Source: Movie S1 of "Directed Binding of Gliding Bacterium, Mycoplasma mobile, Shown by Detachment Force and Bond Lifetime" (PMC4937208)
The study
The authors examine how M. mobile, a fish-pathogenic bacterium with a protrusion at one end of the cell, attaches to and moves on solid surfaces carrying sialylated oligosaccharides. In other experiments they pull starved cells off glass using a bead held in optical tweezers; no bead or tweezers are described for this movie.

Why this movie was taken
It shows the basic behaviour of the wild-type strain (163K), as a reference for the study; a separate movie shows a gli521 (S859R) mutant. It is a single-panel phase-contrast recording. No fluorescent marker is described; cells appear as small dark bodies on a grey background. The surface coating for this movie is not stated; chambers elsewhere in the study were glass coverslips precoated with horse serum, which contains sialylated oligosaccharides. The file has 270 frames of 800 by 450 pixels. Frame interval and scale are not stated, and the frames shown have no clock or scale bar.

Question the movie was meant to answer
How do wild-type cells behave on the surface over time, and if they change position, how and in what orientation?

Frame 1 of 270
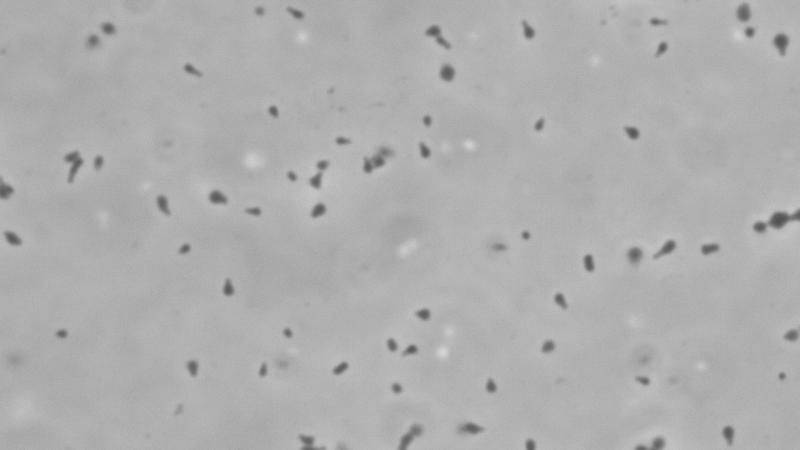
Wild-type *Mycoplasma mobile* cells are scattered over the surface, most of them singly and sharply focused, as expected for bacteria lying on it. These bacteria have no peptidoglycan wall, and an internal cytoskeleton helps maintain their flask shape. Several cells show that polarity here, with a rounded body narrowing to a protrusion at one end.

Other work places the gliding machinery around the base of the protrusion: hundreds of units built from Gli349, the "leg" that binds sialylated oligosaccharides, Gli521, thought to be the "crank" that transmits force, and Gli123, which helps position them. ATP hydrolysis inside the cell powers repeated cycles of leg binding, pulling and release, which normally carry the cell protrusion-first at a few micrometres per second, without flagella or pili.

The protrusions point in many directions, so no common alignment, such as flow might impose, is evident. Some rounder, blurred cells are probably tilted or floating above the surface. Blunt rods with no obvious taper may be dividing cells, and touching cells form small clusters or a chain. One frame cannot show which cells are gliding; the test is whether they travel independently, each led by its tapered end.

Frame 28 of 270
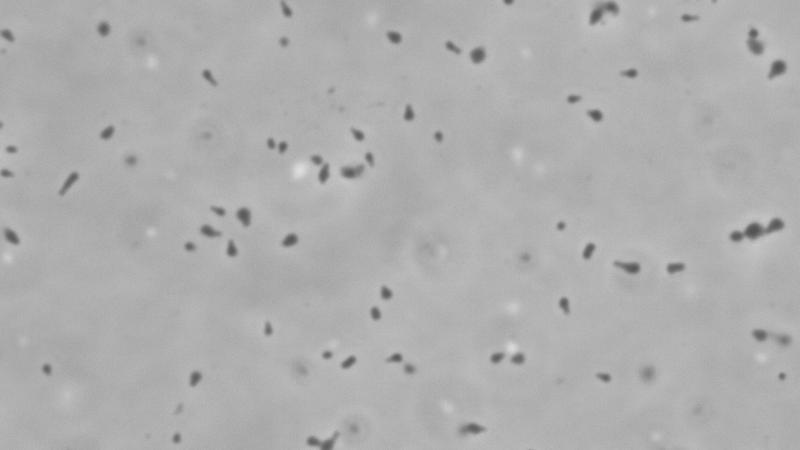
The wild-type cells are gliding independently, each led by its protrusion, which passes the test set earlier. Near the centre-left, one flask-shaped cell advances about two body lengths in the direction its taper points, while a neighbour moves obliquely, also taper-first. Opposed headings rule out bulk flow as the common cause, and paths that follow the cell axis argue against Brownian drift. The nearly even pace suggests many Gli349 legs binding and releasing out of step, so some always hold the surface while Gli521 transmits force; the units themselves are not resolved.

A small cell and a larger one heading opposite ways meet, touch, slide past and separate, so this contact neither traps nor reverses them. The three-cell chain travels as a unit, perhaps pulled by whichever members grip the surface. A few cells hardly move; they may be bound without net propulsion. Without a frame interval, speed cannot be calculated.

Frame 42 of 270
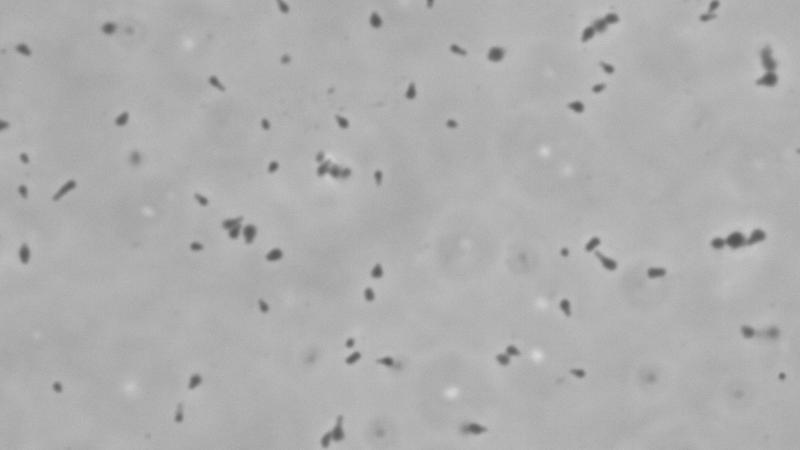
Protrusion-led gliding continues, and the cells now show that they can change heading and crowd together. Left of centre, three cells converge from different sides: two with tapers facing the gap move in from left and below while the larger one comes down, and all three end in contact. Nearby, a small tapered cell glides away from them, and an adjacent pair splits in opposite directions. No shared attraction is evident, so these meetings are probably chance crossings.

To the right, a long flask-shaped cell swings its axis as it advances until its tip meets a blunt rod. Uneven leg pulling across the machinery could steer it this way.

Many defocused, probably floating bodies drift in one general direction, while the three-cell chain moves the opposite way; a weak flow therefore cannot explain its travel. A few tapered cells still stay put, so polarity and attachment alone do not guarantee propulsion.

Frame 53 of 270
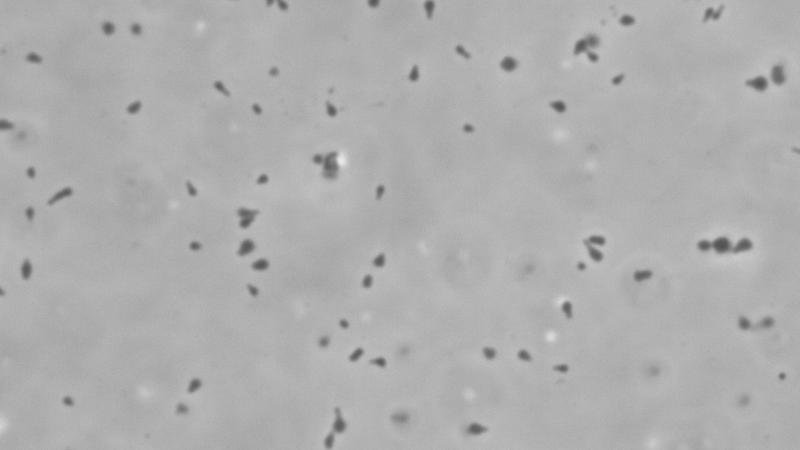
Contacts between gliding cells are proving temporary, probably because each cell keeps pulling along its own axis and nothing lasting binds it to its neighbour. The touching pair below centre separates in opposite directions. In the crowd left of centre, the larger cell slides clear while two smaller ones remain overlapped. At the upper right, the chain breaks: one cell leaves as another arrives protrusion-first and joins the remainder.

The long flask-shaped cell is not stopped by the blunt rod. Its tip slides past the rod's end while the rod pivots until the two lie almost side by side. The rod may have been pushed, or its own legs may have turned it.

The central cluster rotates and compacts, perhaps because its members pull in different directions. The three-cell chain, by contrast, keeps its arrangement and heading, so its cells probably cohere more firmly, possibly through incomplete division. A lone tapered cell near the lower left becomes round and blurred, consistent with tilting off the surface.

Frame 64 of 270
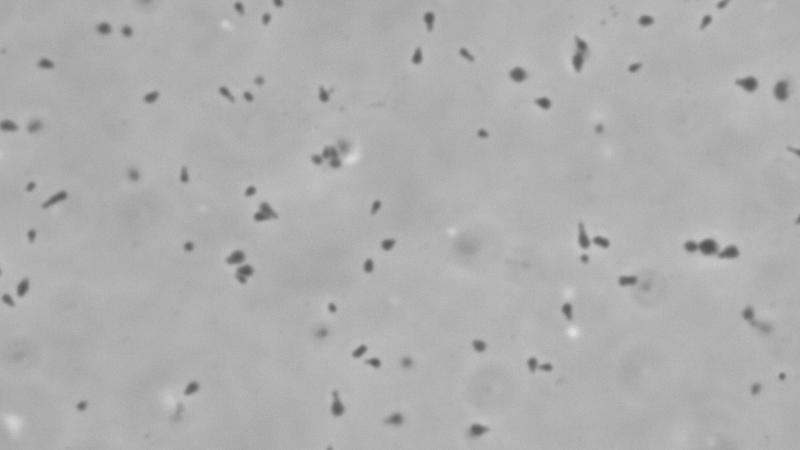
The gliders keep pairing and parting, and the outcome depends on where each protrusion points, as expected if each cell pulls itself along its own axis. At the bottom, two touching cells separate: the flask with its taper pointing up advances that way while its partner leaves the field. The long flask cell swings upright and pulls ahead of the blunt rod, so their side-by-side alignment was brief. Left of centre, two overlapped cells instead travel and turn together, their tapers roughly parallel; shared heading alone could keep them in contact.

The central cluster, compact earlier, loosens and one member blurs, probably lifting while its neighbours hold the surface. Conversely, a blurred cell near the bottom sharpens into a tapered shape and shifts slightly taper-first, suggesting that it has settled and its legs may be engaging. The three-cell chain keeps its heading at roughly four-fifths of a typical single glider's pace, so being joined costs it little speed. A tapered cell near the bottom still makes little progress.

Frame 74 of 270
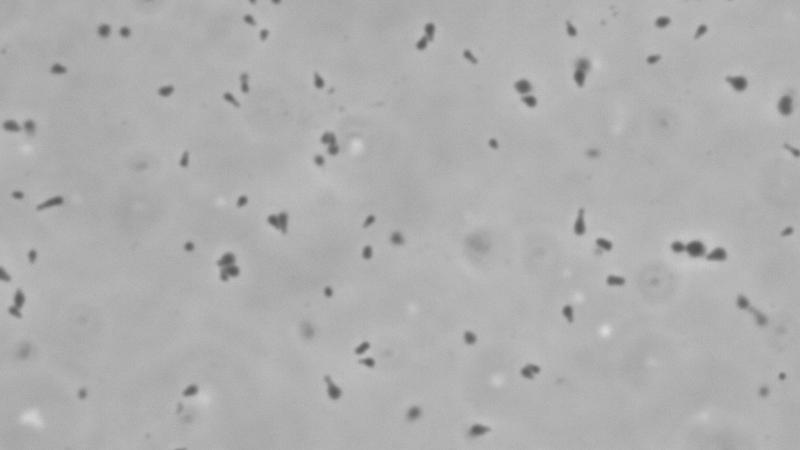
The gliders are still protrusion-led, and head-on meetings now show that a blocked path does not switch off propulsion at once. Near the top, two flasks with facing tapers close on each other and overlap; to their right, another runs taper-first into a larger cell. A nearby touching pair separates: one leaves taper-first while its partner heads the opposite way with a blurred companion attached, perhaps towing a cell with little grip of its own.

Attachment is proving reversible. The central cluster's blurred member vanishes while its neighbours stay down. The settling I inferred near the bottom did not last: that cell rounds, blurs and drifts away from its taper's direction, so too few legs probably held.

At the right, a trailing cell sharpens behind a leading body, joined by a thin link as both advance. This could be incomplete division or simple tip contact. The three-cell chain keeps its steady heading, and several tapered cells remain nearly stationary.

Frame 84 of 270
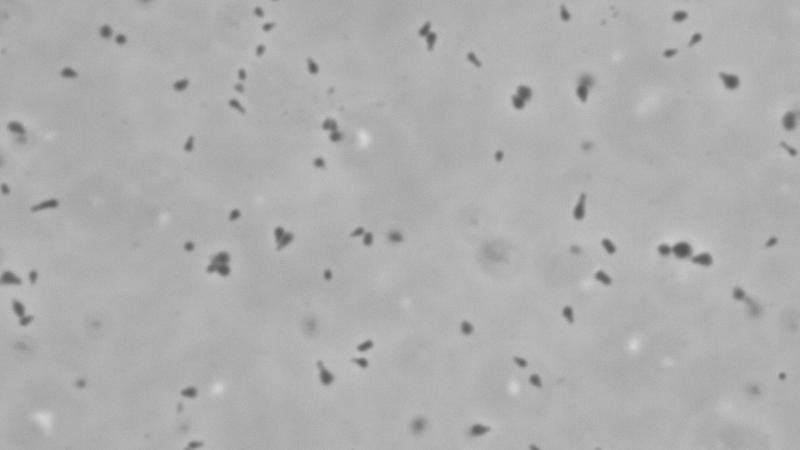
Propulsion continues through contact, so cells meeting head-on now slip past each other. At the top, the two flasks that met with facing tapers exchange places: the lower-lying cell points down and the upper one points up, each still on its own heading. At the bottom, an overlapped pair peels apart in opposite directions, both taper-first. Steady leg pulling, with only weak cell-cell adhesion, could explain both outcomes.

Contact can also become rotation. The smaller flask that ran into a larger cell swings around its side without leaving it, perhaps because its legs keep pulling while the larger body blocks the direct path. The two overlapped cells left of centre likewise turn as they travel.

The linked cells at the right still advance together although the trailing one blurs again. It is probably being towed with little surface grip, so the leader may supply most of the force. The long flask and three-cell chain keep their headings, while a few tapered cells still barely move.

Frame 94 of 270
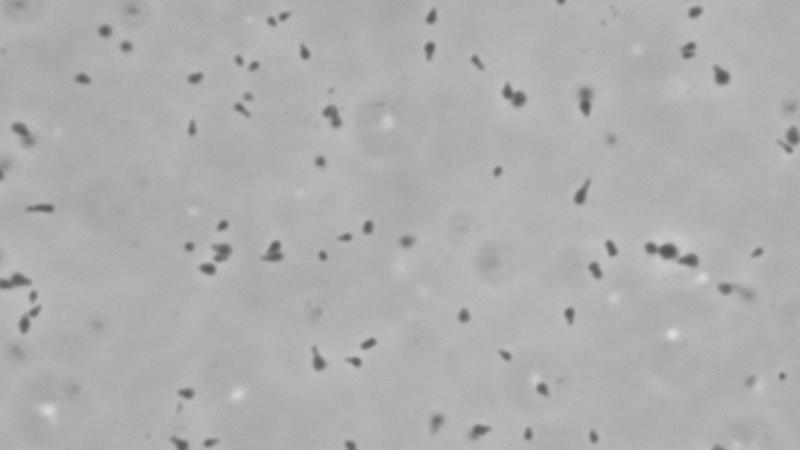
The gliders now separate cleanly after contact, so motors on both cells evidently keep working and cell-cell adhesion is usually weak. The two flasks that slipped past each other at the top are several body lengths apart, one heading up and the other down, each taper-first. Similar pairs part near the centre-left and lower right, and one cell leaves the crowd at left, while at the upper right two small cells meet and come to lie side by side.

Some contacts still hold. The small flask at upper centre keeps swinging around its larger partner, and two cells still carry blurred companions that move with them. In the three-cell chain, the rearmost cell's taper points along the chain's heading, so it may be pushing as well as being pulled.

The long flask advances but veers, and a large flask at upper right also turns as it moves, perhaps from uneven leg pulling. A few small round cells stay fixed, apparently bound without net propulsion.

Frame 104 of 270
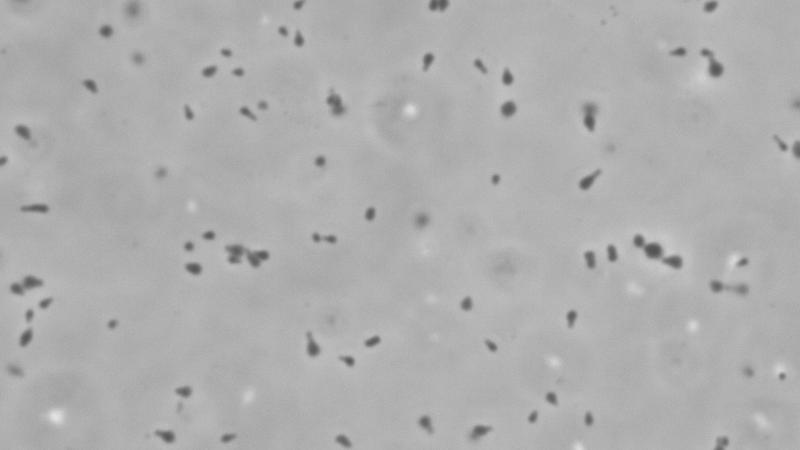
Sustained pulling now frees the small flask at upper centre: after swinging around its larger partner it points away, and a gap opens as it leaves taper-first. The partner's body had probably been only an obstacle, with little adhesion between them. The pair side by side at upper right also splits in opposite directions, and one member runs into the tip of the large flask advancing toward it.

Contacts form as readily as they break. Left of centre, two overlapping groups converge into one crowd, while two small cells nearby meet after approaching along different headings.

Lone cells also steer: the long flask turns its protrusion rightward while advancing with nothing touching it, so collision is not needed, and uneven leg pulling remains a plausible cause. The three-cell chain pivots slightly but keeps moving. At the right, the trailing linked cell sharpens again, the thin link still joining it to its leader; their persistent connection makes incomplete division more likely, though not proven.

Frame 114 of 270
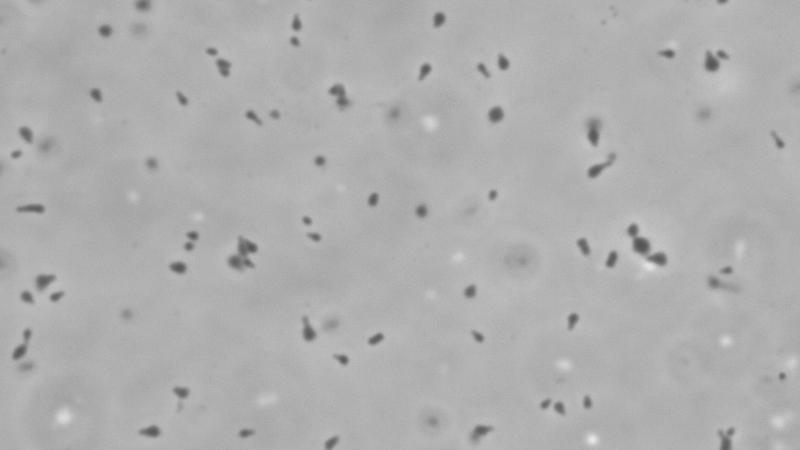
The cells keep gliding while others join or leave the surface, so the moving population is in exchange with the liquid above. Near the bottom centre, a tapered cell rounds and blurs within a few frames, probably because too few Gli349 legs still hold it. Conversely, a floating body beside the long flask sharpens into a small cell, then touches the flask's advancing tip. It is too early to say whether this newcomer propels itself.

Most encounters again end in passage. At upper right, the small cell blocked by the large flask slides across its tip to the other side. At the top, two cells cross, the flask leaving in its taper's direction, and the gap behind the small flask freed earlier widens. The crowd left of centre compacts instead, probably because its members pull at odds.

The three-cell chain advances but bends as its front cell swings upward, so its joints are flexible. The linked pair at right blurs yet stays connected, suggesting that its link outlasts firm surface contact.

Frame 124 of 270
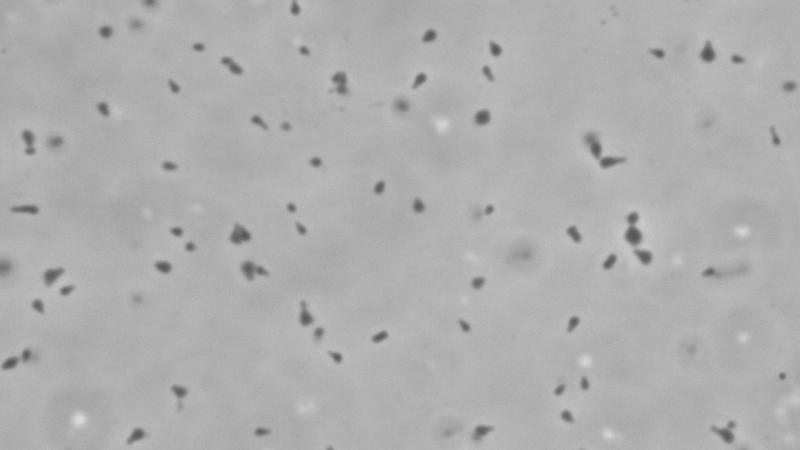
The cells' opposing pulls now split the crowd left of centre: one group moves up, the other down, so its compaction was temporary. At upper right, the large flask and the small cell that crossed its tip also part, again pointing to weak cell-cell adhesion.

The newcomer at the long flask's tip fades from focus and disappears, so its hold was probably too weak to become propulsion. The flask keeps turning rightward and advancing, while the cell with a blurred companion arrives protrusion-first at its rear. Elsewhere, a floating body left of centre sharpens into an elongated cell. It had been drifting along like other floaters, so its movement so far need not be gliding.

The three-cell chain stays together but swings nearly upright, its rear cell still meeting the middle one at its tapered tip. At the right, both members of the linked pair go out of focus, so the pair has probably lost most of its surface grip. A small sharp cell glides across the pair's front end and comes out ahead of it, so the sharp body now at the front is almost certainly this passer-by, not the original leader.

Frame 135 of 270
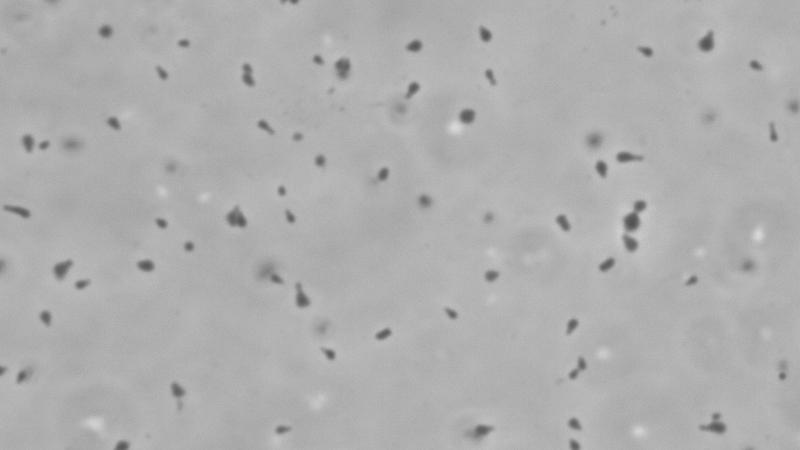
Working gliders are now leaving poorly attached cells behind, as expected if surface grip is strong and cell-cell adhesion weak. Behind the long flask, the cell with a blurred companion pulls free and slips past the flask's rear, leaving the companion hanging almost in place while the flask advances rightward. At the right, the small cell that had crossed the linked pair continues on its own heading, taper-first. The lifted pair falls behind and fades to a single blurred body, so it may have swung end-on or lost a member out of focus. This separation is only the passer-by leaving and says nothing about whether the pair's own link broke.

Detachment also breaks up the crowd's lower group: its bulky part blurs, probably lifting, while a small tapered cell stays down and emerges taper-first. Two lone cells, one to the left and one near the centre, also blur with little net travel, probably losing their hold.

By contrast, the three-cell chain climbs while its rear cell swings beneath the middle one, so this more durable joint bends without breaking.

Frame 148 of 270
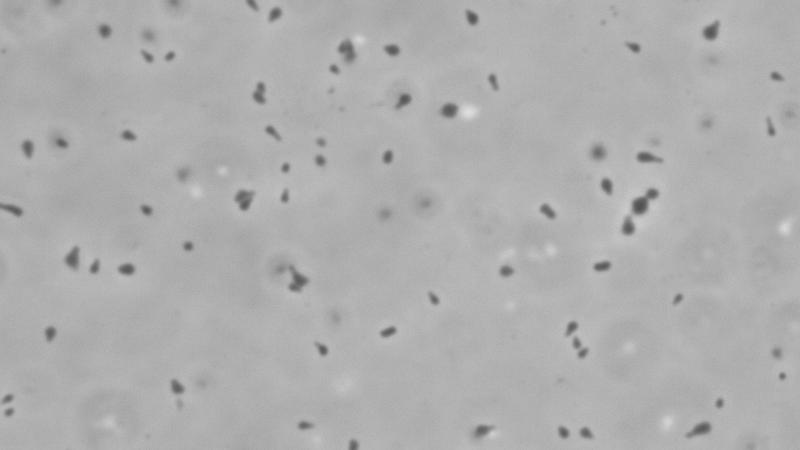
Both cells can be active in a collision, and here their legs seem to keep pulling after they touch. Left of centre, the small tapered cell that emerged from the crowd meets a flask climbing taper-first. They overlap, and the small cell ends beside the flask's body instead of stopping at its tip, while the lifted cell stays blurred beside them.

Cell-cell adhesion again looks weak: at the bottom right, a large flask glides off in its taper's direction while its small partner leaves upward. At the far left, a small cell leaves its neighbour and reaches a blurred, probably lifted body.

Near the centre, a glider moves away from a faint body drifting the opposite way, as expected if only the glider is gripping. The round cell nearby blurs further but barely travels, so it may be tilting on a remaining tether rather than floating free.

The three-cell chain straightens again as it advances, its rear cell still joined at the tapered tip, supporting a flexible but durable connection.

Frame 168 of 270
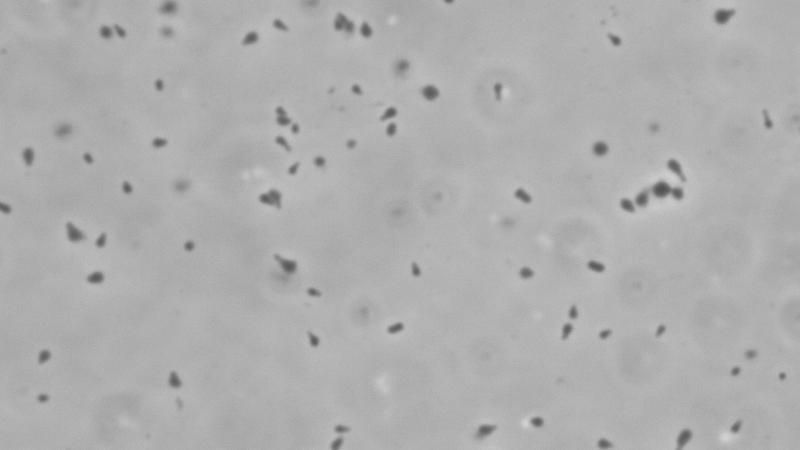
The cells' independent pulling keeps rearranging contacts: the overlap left of centre resolves as its small cell slides past the flask's body and leaves taper-first, while the flask climbs the opposite way. The lifted companion ends at the flask's rear, as if left behind. In the loose trio below right, the middle cell likewise slips past a downward-pointing flask and another departs.

At the right, the chain gains a neighbour. Its rear cell swings round as the chain moves rightward, and a formerly separate cell closes on that end, making a line of four. A long flask also turns until its protrusion reaches the chain's front cell. Whether these contacts will hold is unclear.

Surface grip differs within pairs too: above centre, a blurred body parts from a tapered cell and drifts away while the tapered cell stays sharp and edges taper-first, probably because its legs still hold. Elsewhere, a blurred round cell above the chain sharpens almost in place, consistent with settling, but without evident gliding.

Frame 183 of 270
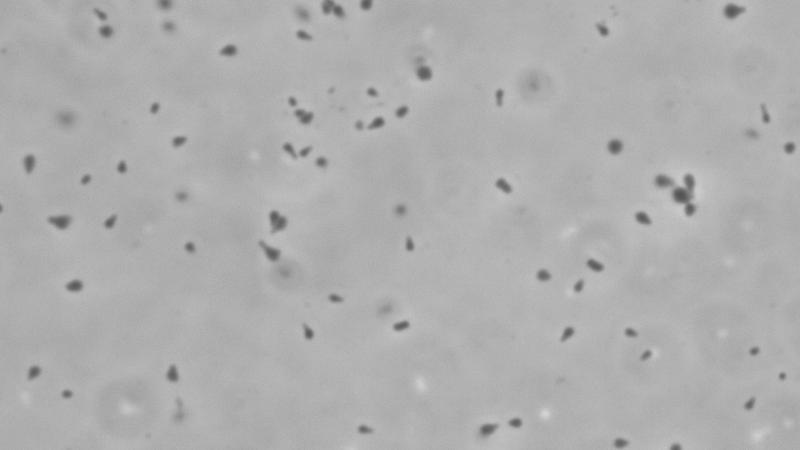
The long-lived three-cell chain again proves more durable than a new contact. The cell that made it a line of four separates early and falls behind, while the chain's rear member swings up around its neighbour. The long flask that touched the front cell also swings, now lying against the chain, so the group becomes compact. Opposing pulls on flexible joints could fold it this way.

Elsewhere gliders keep slipping past one another. Above centre, an oval cell rounds a tapered one and leaves, while the tapered cell advances tip-first to a faint round body. Left of there, a small cell joins a pair, apparently works along its edge, and emerges on the far side.

Left of centre, the climbing flask pulls away taper-first, leaving its blurred companion nearly in place, as expected if only the flask's legs grip. Near the centre, a floating body sharpens into a small round cell, probably settling, but does not clearly glide. Several tapered cells remain nearly stationary.

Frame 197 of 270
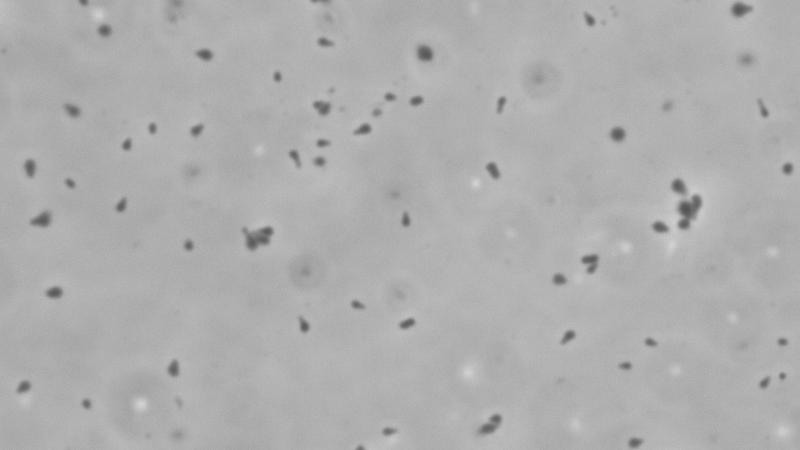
Opposing cells again meet and pack together while their legs probably keep pulling. Left of centre, the flask that shed its blurred companion climbs taper-first into a small group coming down. The group swings against its side and they form one compact crowd, while the abandoned body drifts away with the other floaters. At right of centre, a small cell climbs to a blunt rod and the two end side by side, and near the bottom a small cell runs onto a large flask that barely moves.

Above centre, the tapered cell slides past the faint round body that met its tip. The cell advances taper-first while the body passes to its rear in the floaters' direction, suggesting that the body has little grip.

The three-cell chain and the long flask against it stay compact as they move. The fourth cell, which I said fell behind, keeps pace and narrows the gap, so it is probably gliding on its own.

At the upper left, a floating body sharpens into an elongated cell, probably settling, without clear gliding yet.

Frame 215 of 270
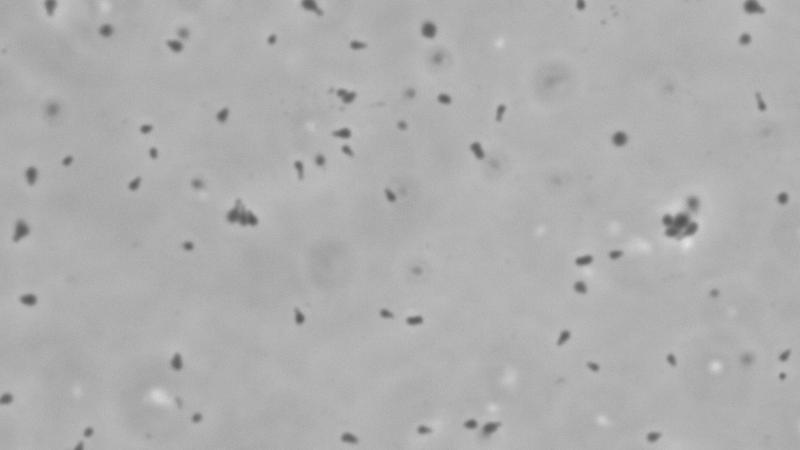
The cells' surface motors now drive crowding in some places and clean passage in others. At the right, the separate lower-left cell closes its gap and joins the chain and long flask in a tight rosette. The chain does not dissolve in it: its small front cell swings round the large middle cell, from below to the far side, while still touching it. The chain's rear cell blurs yet stays beside the group, probably lifted but still held. Left of centre, the crowd moves upward and turns as one, with a slender taper at its leading side; that cell may supply much of the pull.

Small cells elsewhere escape. One leaves the blunt rod, another works around the large bottom flask, and above centre a third slides past a tapered cell's tip as both keep going. The central small flask climbs past a floating body without capturing it.

The elongated cell at upper left, probably the one that had settled, moves against the floaters' drift, then rounds and blurs. It may have glided briefly before too few legs held. A small cell above centre also blurs and drifts with the floaters.

